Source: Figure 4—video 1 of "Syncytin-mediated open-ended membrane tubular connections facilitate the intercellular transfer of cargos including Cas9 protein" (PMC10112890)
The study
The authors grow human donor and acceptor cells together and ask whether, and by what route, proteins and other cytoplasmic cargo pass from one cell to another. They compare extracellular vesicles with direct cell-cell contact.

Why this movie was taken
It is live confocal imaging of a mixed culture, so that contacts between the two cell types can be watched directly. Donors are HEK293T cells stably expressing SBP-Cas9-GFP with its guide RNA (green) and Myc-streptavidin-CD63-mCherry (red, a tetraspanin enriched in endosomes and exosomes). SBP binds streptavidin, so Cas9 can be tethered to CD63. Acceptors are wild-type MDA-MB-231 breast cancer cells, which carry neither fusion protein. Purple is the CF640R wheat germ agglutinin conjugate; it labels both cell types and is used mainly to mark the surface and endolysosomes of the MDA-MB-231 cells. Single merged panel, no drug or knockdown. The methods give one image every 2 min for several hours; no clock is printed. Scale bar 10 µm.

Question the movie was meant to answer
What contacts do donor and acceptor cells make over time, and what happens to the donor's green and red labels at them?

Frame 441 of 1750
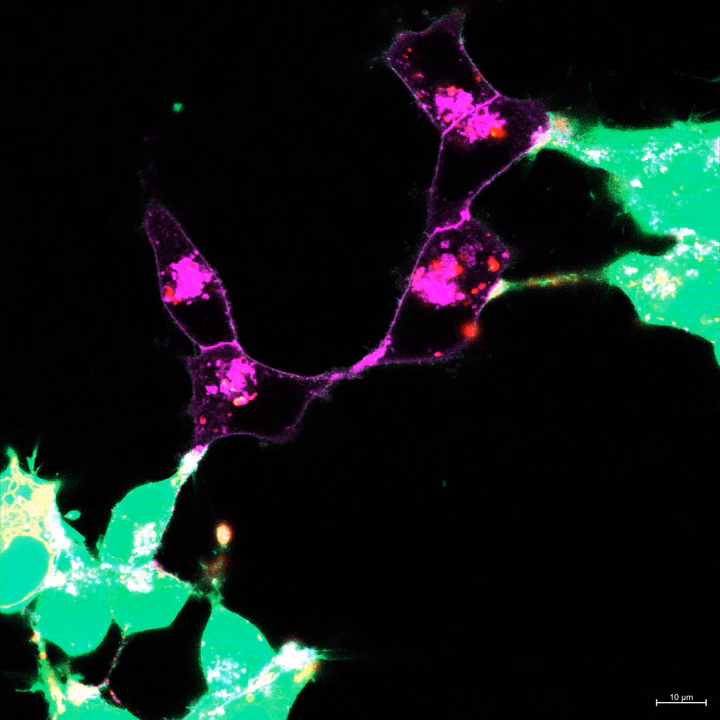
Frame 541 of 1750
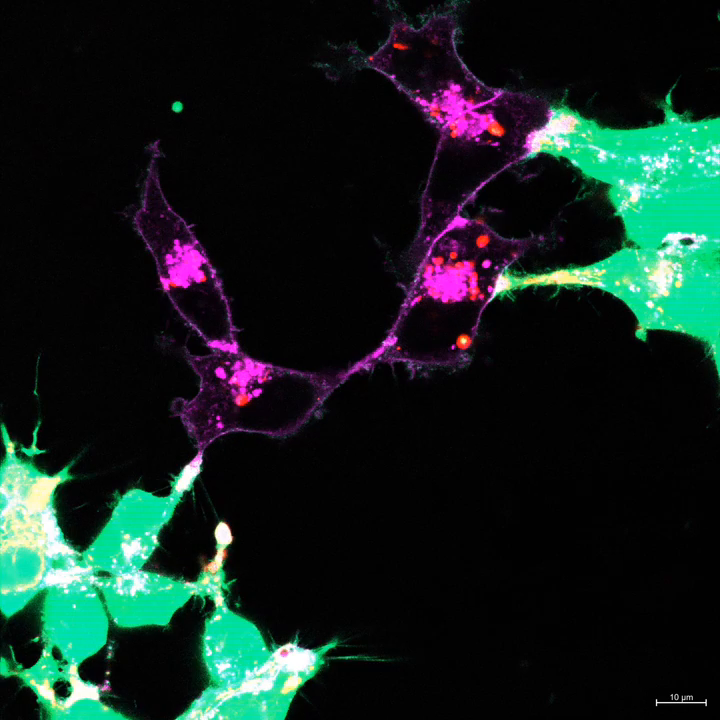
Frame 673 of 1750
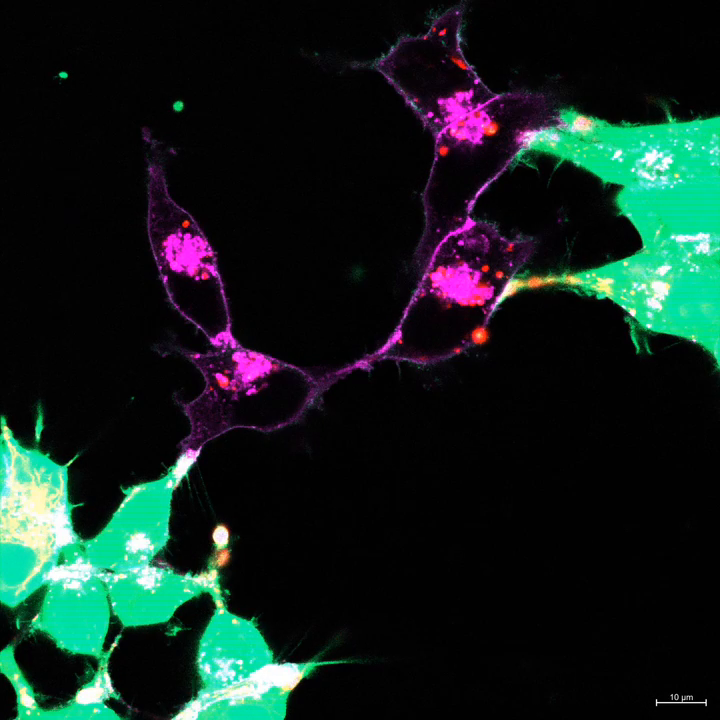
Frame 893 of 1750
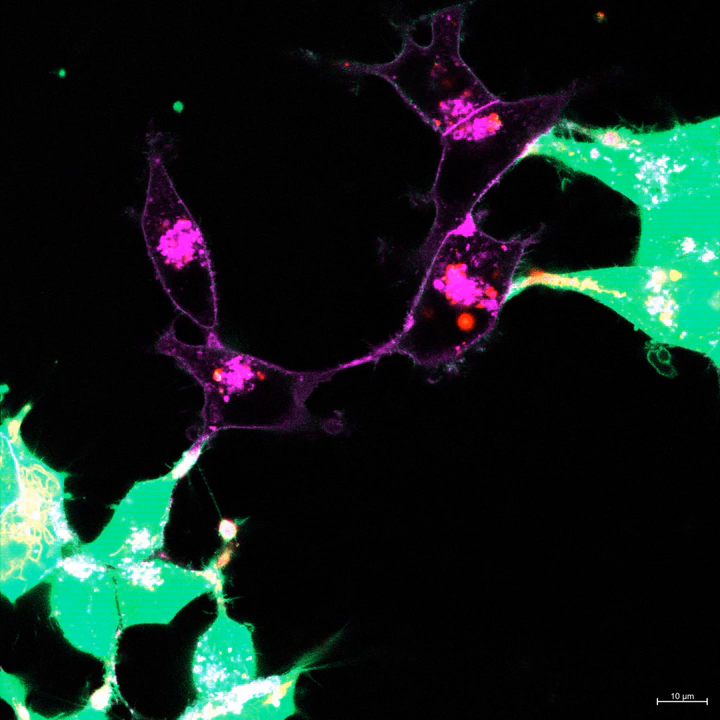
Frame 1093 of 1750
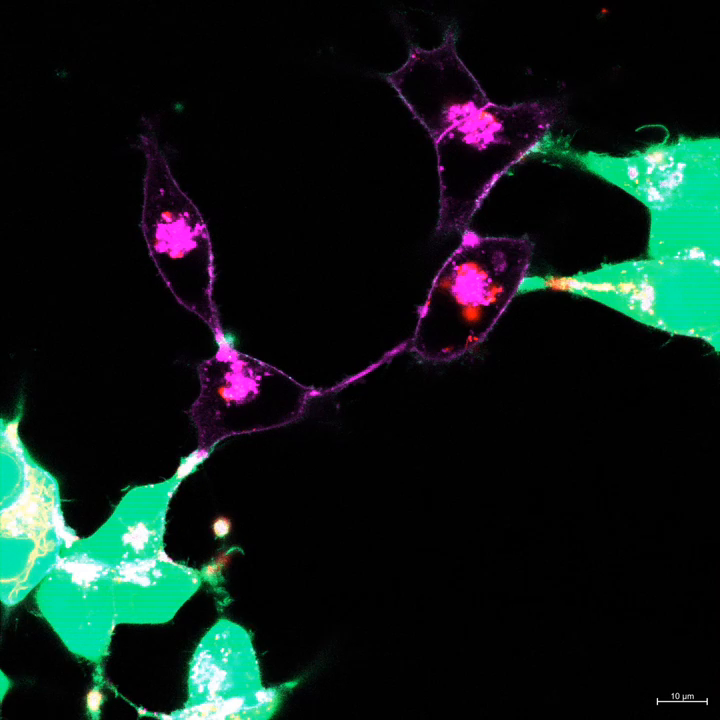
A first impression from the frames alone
A WGA-rich, Cas9-GFP-poor strand lies along the donor edge, then seems to peel off as the branched bridge. Frames: a thin WGA-rich, Cas9-GFP-poor patch lies in the concave corner between donors from about 441, and WGA-rich beads line the donor margin at about 893-1313. At 1313-1343 a gap opens between the donor and a beaded strand, and by 1393-1492 that strand is one arm of the forked link. Inference: the late branch is at least partly older membrane that came free, not new outgrowth. Its low Cas9-GFP suggests an acceptor process lying on the donor, or an emptied donor tether. An acceptor origin would mean contact is also built from the acceptor side, and material could move in reverse.

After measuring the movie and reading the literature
Donor-edge membrane strand peels into branched bridge
In one event, a beaded membrane strand along the edge of two touching donor cells comes free and becomes one arm of a forked bridge, and its colour balance is mostly like other thin donor strands rather than like the cancer cells' own thin processes.

What is untested comes first. No acceptor-only membrane marker or z-stack exists for this event, no single bead was followed from 441 to 1311, and there is one peeling event in one movie.

What is seen: two touching donors lie below an acceptor, and one is bridged to it. The concave corner between the donors holds a dim, Cas9-GFP-poor wedge from the first images, and a WGA line by about 281. WGA-rich beads line the donor margin from about 841. A small hole opens beside this line at 1281-1291 and widens. By 1371-1401 a beaded strand hangs free from the bridge root to a bright node that has moved about 3.7 µm since 1311. Focus then jumps at 1411-1460, but image 1421, back in plane, shows the node meeting the bulb-tipped process. By 1471-1501 the strand is one arm of the fork. So this arm is, at least partly, older membrane that came free.

The second inference, that low Cas9-GFP points to an acceptor process, is not supported. Cytosolic GFP should fall with volume while WGA follows surface, so a thin donor process should look WGA-rich; donor filopodia do (ratio 0.40-0.52). The strand and late arm have median ratios of 0.35-0.77, a donor-donor strand 0.29-0.64, and a thin acceptor-acceptor link 2.8-3.5. Acceptor-like points number 2 of 132 in the strand, 3 of 254 in the donor-donor control and 176 of 188 in the acceptor link. Against this, subtracting the brighter-side background raises the strand to 20 of 132 while the control stays at 3 of 254, so some acceptor membrane is possible. At one other site in the movie, similar beads and strands occur between donors with no acceptor in view. WGA also outlines HEK293T cells alone.

Other movies add little. None of 3 shows a clear peel, although sampling was sparse. WGA-rich lines between donors appear in 2 of 3. The Fig 8 beaded fibres appear with a focus change and are not used.

The best account is a donor marginal or junctional strand left suspended between attachment points. The cause, cell separation, is inferred. The paper shows this bridge but not the peeling; it already allows protrusions from either cell, and Figure 8D shows an acceptor process along a donor. Strands formed by cell dislodgement are a recognised class. What is left as new is a single ordinary example; nothing here shows reverse transfer.

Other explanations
1. Acceptor process lying on the donor, then freed. For: it joins the bridge root next to the acceptor; 20 of 132 points are acceptor-like under the harsher background; Figure 8D shows by EM a syncytin-2 knockdown MDA-MB-231 process lying along a donor. Against: 2 of 132 under the standard background, against 176 of 188 for an acceptor link; the look occurs with donors alone. Donor GFP entering a fused acceptor process could lower the ratio. About 12%.
2. Mixed strand, acceptor and donor membrane fused or side by side. For: the same 20 of 132 points; the bridge contains both. Against: no colour boundary seen. About 12%.
3. New outgrowth at 1313-1393. For: filopodia active nearby. Against: the line is there before the gap opens and stays attached at both ends. About 4%.
4. Focus or projection artefact. For: single plane, focus jump at 1411-1460. Against: the peel progresses over about 10 images and is finished by 1401, before the jump. About 4%.
5. WGA-binding extracellular material on a donor strand. For: beads. Against: GFP is continuous along the strand. Not excluded; included in the donor estimate.

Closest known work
Nearest opened: PMC13237313 (selected passages), a review naming two nanotube formation modes, filopodial protrusion and cell dislodgement. Same: a contact becomes a suspended strand. Differs: review, not this culture; no strand along a donor edge turning into a fork arm in the passages read.
PMC9551289 (opened, selected passages): WGA-labelled nanotubes in HEK293 cells, N-cadherin towards the nanotube end, breakage dependent on separation speed of cell pairs. Same: HEK cells, WGA, strands under separation. Differs: one cell type, no donor-acceptor bridge.
Not opened, abstracts only: PMC9786993 and PMC11473597 (migrasomes on retraction fibres; identity untested here); PMC9806176 (nanotubes between normal and cancer cells).
Source PMC10112890.
Left as new: only this single example in a donor-acceptor bridge, with a colour comparison.

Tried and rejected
- Node tracking from 1171: jumps between bright spots before 1311, so only 1311-1391 is used.
- Following single beads from 441 to 1311: not attempted object by object; sampled images show pattern, not identity.
- First acceptor-link measurement missed the structure and was repeated on the correct line. One acceptor sample (frame 441) also missed and is ignored.
- Background test: the result depends on which side is subtracted; both are reported.
- A second peel at the lower-left donor site: dense view shows the strand and margin beads but no clear peel, so it is used only as a control for appearance.
- Fig 8 beaded fibres as separation strands: coincide with an apparent focus change, so not used as support.
- A second peel in Fig 6 video, early frames: none seen.
- Frames 1411-1460 as structural change: rejected as focus change.

